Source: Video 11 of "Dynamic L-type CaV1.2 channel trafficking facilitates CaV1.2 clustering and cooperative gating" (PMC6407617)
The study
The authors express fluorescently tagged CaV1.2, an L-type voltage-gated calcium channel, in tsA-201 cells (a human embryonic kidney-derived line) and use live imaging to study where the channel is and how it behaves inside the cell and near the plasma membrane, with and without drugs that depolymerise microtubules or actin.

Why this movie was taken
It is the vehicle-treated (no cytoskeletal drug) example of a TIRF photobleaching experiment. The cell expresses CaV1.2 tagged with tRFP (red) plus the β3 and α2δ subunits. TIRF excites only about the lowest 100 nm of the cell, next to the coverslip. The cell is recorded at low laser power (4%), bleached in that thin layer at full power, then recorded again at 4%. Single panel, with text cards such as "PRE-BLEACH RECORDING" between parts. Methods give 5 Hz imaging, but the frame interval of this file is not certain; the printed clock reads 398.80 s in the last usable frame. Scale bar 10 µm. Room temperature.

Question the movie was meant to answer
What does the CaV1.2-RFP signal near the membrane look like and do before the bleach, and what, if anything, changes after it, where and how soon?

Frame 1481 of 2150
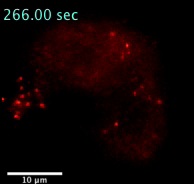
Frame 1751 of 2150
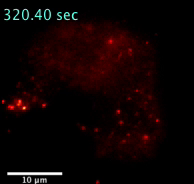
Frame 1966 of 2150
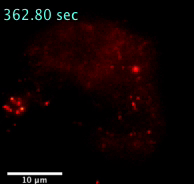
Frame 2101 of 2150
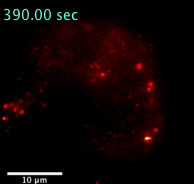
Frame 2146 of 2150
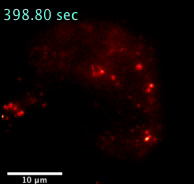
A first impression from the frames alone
A branched or loop-shaped CaV1.2-tRFP structure forms where neck carriers arrive. Seen: a compact carrier with a short dim tail is in the neck at 374.8 s. At 386.8 s a bright punctum sits at the lower edge of the main body, with a thin curved strand and a smaller spot beside it. By 390 s several short arms surround the punctum. By 398.8 s the arms outline an open triangular or ring-like figure about 2 µm across, with the bright punctum at one corner and a second carrier about 2 µm away. The notes describe the carriers but not this structure. Established: sorting and recycling endosomes put out tubules, and ER-plasma membrane contacts and Golgi outposts can also look reticular. Inference: the capture site may be a tubulating endosomal hub that receives channel carriers and re-sorts them. Several vesicles lying close together under the resolution limit would look similar.

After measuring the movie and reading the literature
Calcium-channel carrier stops at a small vesicle cluster
Once, near the end of the movie, a bright packet of calcium channels stopped beside faint dots and strands that brightened just before it came to rest and then looked like a branched patch about 2 micrometres wide, but whether they are one compartment cannot be told.

What cannot be shown comes first. This is one event in one cell, with no organelle marker, every fourth frame, and a recording that ends before anything leaves. The tests that would identify a sorting hub (continuity below the resolution limit, cargo exit, Rab11, SNX1 or EHD1) cannot be run here.

What is seen: a bright CaV1.2-tRFP carrier moves up-left and rests from frame 2085 at the lower edge of the main body, beside dots and strands that form a branched patch about 2 µm wide. The first reading needs four corrections.

First, neither of the 2 bright carriers climbs from the lower lobe; both first appear as dim blobs beside the neck, and the reported tail is a stationary neighbour. Second, parts of the patch are present earlier, and the late pattern is weakly there about 30-70 s before, at the top of the range for shifted positions, though it is not steady. Third, the arms brighten 1.6-2.4 s before the carrier comes to rest, with a dim gap between them, and the carrier loses only 9-28% of the light gained. If display brightness tracks fluorescence, most arm signal came from elsewhere, most simply membranes entering the illuminated layer. Fourth, 0 of 12 hub detections contained a hole.

Evidence the other way: the bridge to the punctum rises to 62-73% of arm height and is full at the last frame, so real connection remains possible, and the timing leaves a causal role open.

Does arrival generally bring brightening? Across three TIRF movies, 5 of 36 travel-then-stop cases exceeded 95% of local control times, against about 2 by chance. A general capture-and-sort rule is not supported. Branched shapes alone are common in Videos 1 and 15, and Video 16 shows a lobed junction.

The source paper already describes tubules, fusion, fission and hotspots, and shows that the drugs lower fusion and fission. Its TIR-FRAP figure stops at 250 s, and no opened figure shows this event. Supplementary images could not be displayed.

I commit at about 60% to a carrier resting beside an existing vesicle-tubule group that partly surfaces; one continuous tubulating endosome 20%, chance gathering 15%, Golgi or ER 4%, artefact 1%. What is new beyond the paper is a single unreported example.

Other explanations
1. One continuous tubulating sorting or recycling endosome that captures and re-sorts carriers (about 20%). For: elongated arms; bridge 62-73% of arm height after 2129; punctum rests at least 12 s. Against: gaps when arms first brighten; 0 carriers seen leaving along an arm; only 5 of 36 travel-then-stop cases brighten around them; no marker. Arm continuity and exit are untested because the movie ends.
2. Separate vesicles gathered by chance (about 15%). For: gaps near the resolution limit; comparable regional rises at about 10 separate times and places in the body (126 of 21,902 overlapping windows cell-wide); 5 of 36 is close to chance. Against: patch persists about 15 s; timing.
3. Golgi or ER (about 4%). Golgi is a large central mass in Video 6 and the paper finds movement independent of ER, in other cells. Untested in this cell; Video 5 was not opened.
4. Drift, focus or bleaching (about 1%). Reference does not rise.

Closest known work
Nearest: PMC6407617 (source; opened). Same construct and cells; CaV1.2 vesicles fuse with and split from ovoid hotspots near the membrane, with tubules described too. Left as new: one unreported example in Video 11 in which faint strands brighten about 2 s before a carrier comes to rest beside them. This is a further example, not a new behaviour.
PMC9359993 (opened, passages): Rab5, Rab10 and Rab11 vesicles kiss-and-run on SNX1 sorting endosomes in C. elegans and mammalian cells; has markers and other cargo.
PMC3091875 (opened, passages): live tubule fission from early endosomes; other cargo.
PMC8769284 (opened, passages; review): CaV1.2 in Rab4a and Rab11a endosomes of cardiomyocytes; no branched hub in the passages read.
PMC11804677 (opened, passages): refers to endosomal CaV1.2 reservoirs.
PMC2952625 (opened, passages): TRPM8 puncta, fusion and fission rare; a contrast.
PMC4214196, PMC7948492: abstract openings only.

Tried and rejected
Ring: 0 of 12 hub detections hollow. Carrier emptying into the arms: 9-28% of the gain. Climb from lower lobe: 0 of 2 bright carriers. Arrival generally followed by local brightening: 5 of 36. Large deep halo: no rise at 15-20 px.
Corrected: I earlier called a fixed pre-existing pattern excluded because arm-template bins were low. The late template had reached 0.40 mean and 0.65 maximum in frames 1761-1960, and stricter filtering still gives 0.43, above the 95% null. It falls to 0.04 in 2001-2024, so a steady fixed pattern is not shown either.
Not run: comparison with drug-treated TIRF, ER movie, full frame rate, markers, anything after the movie ends.

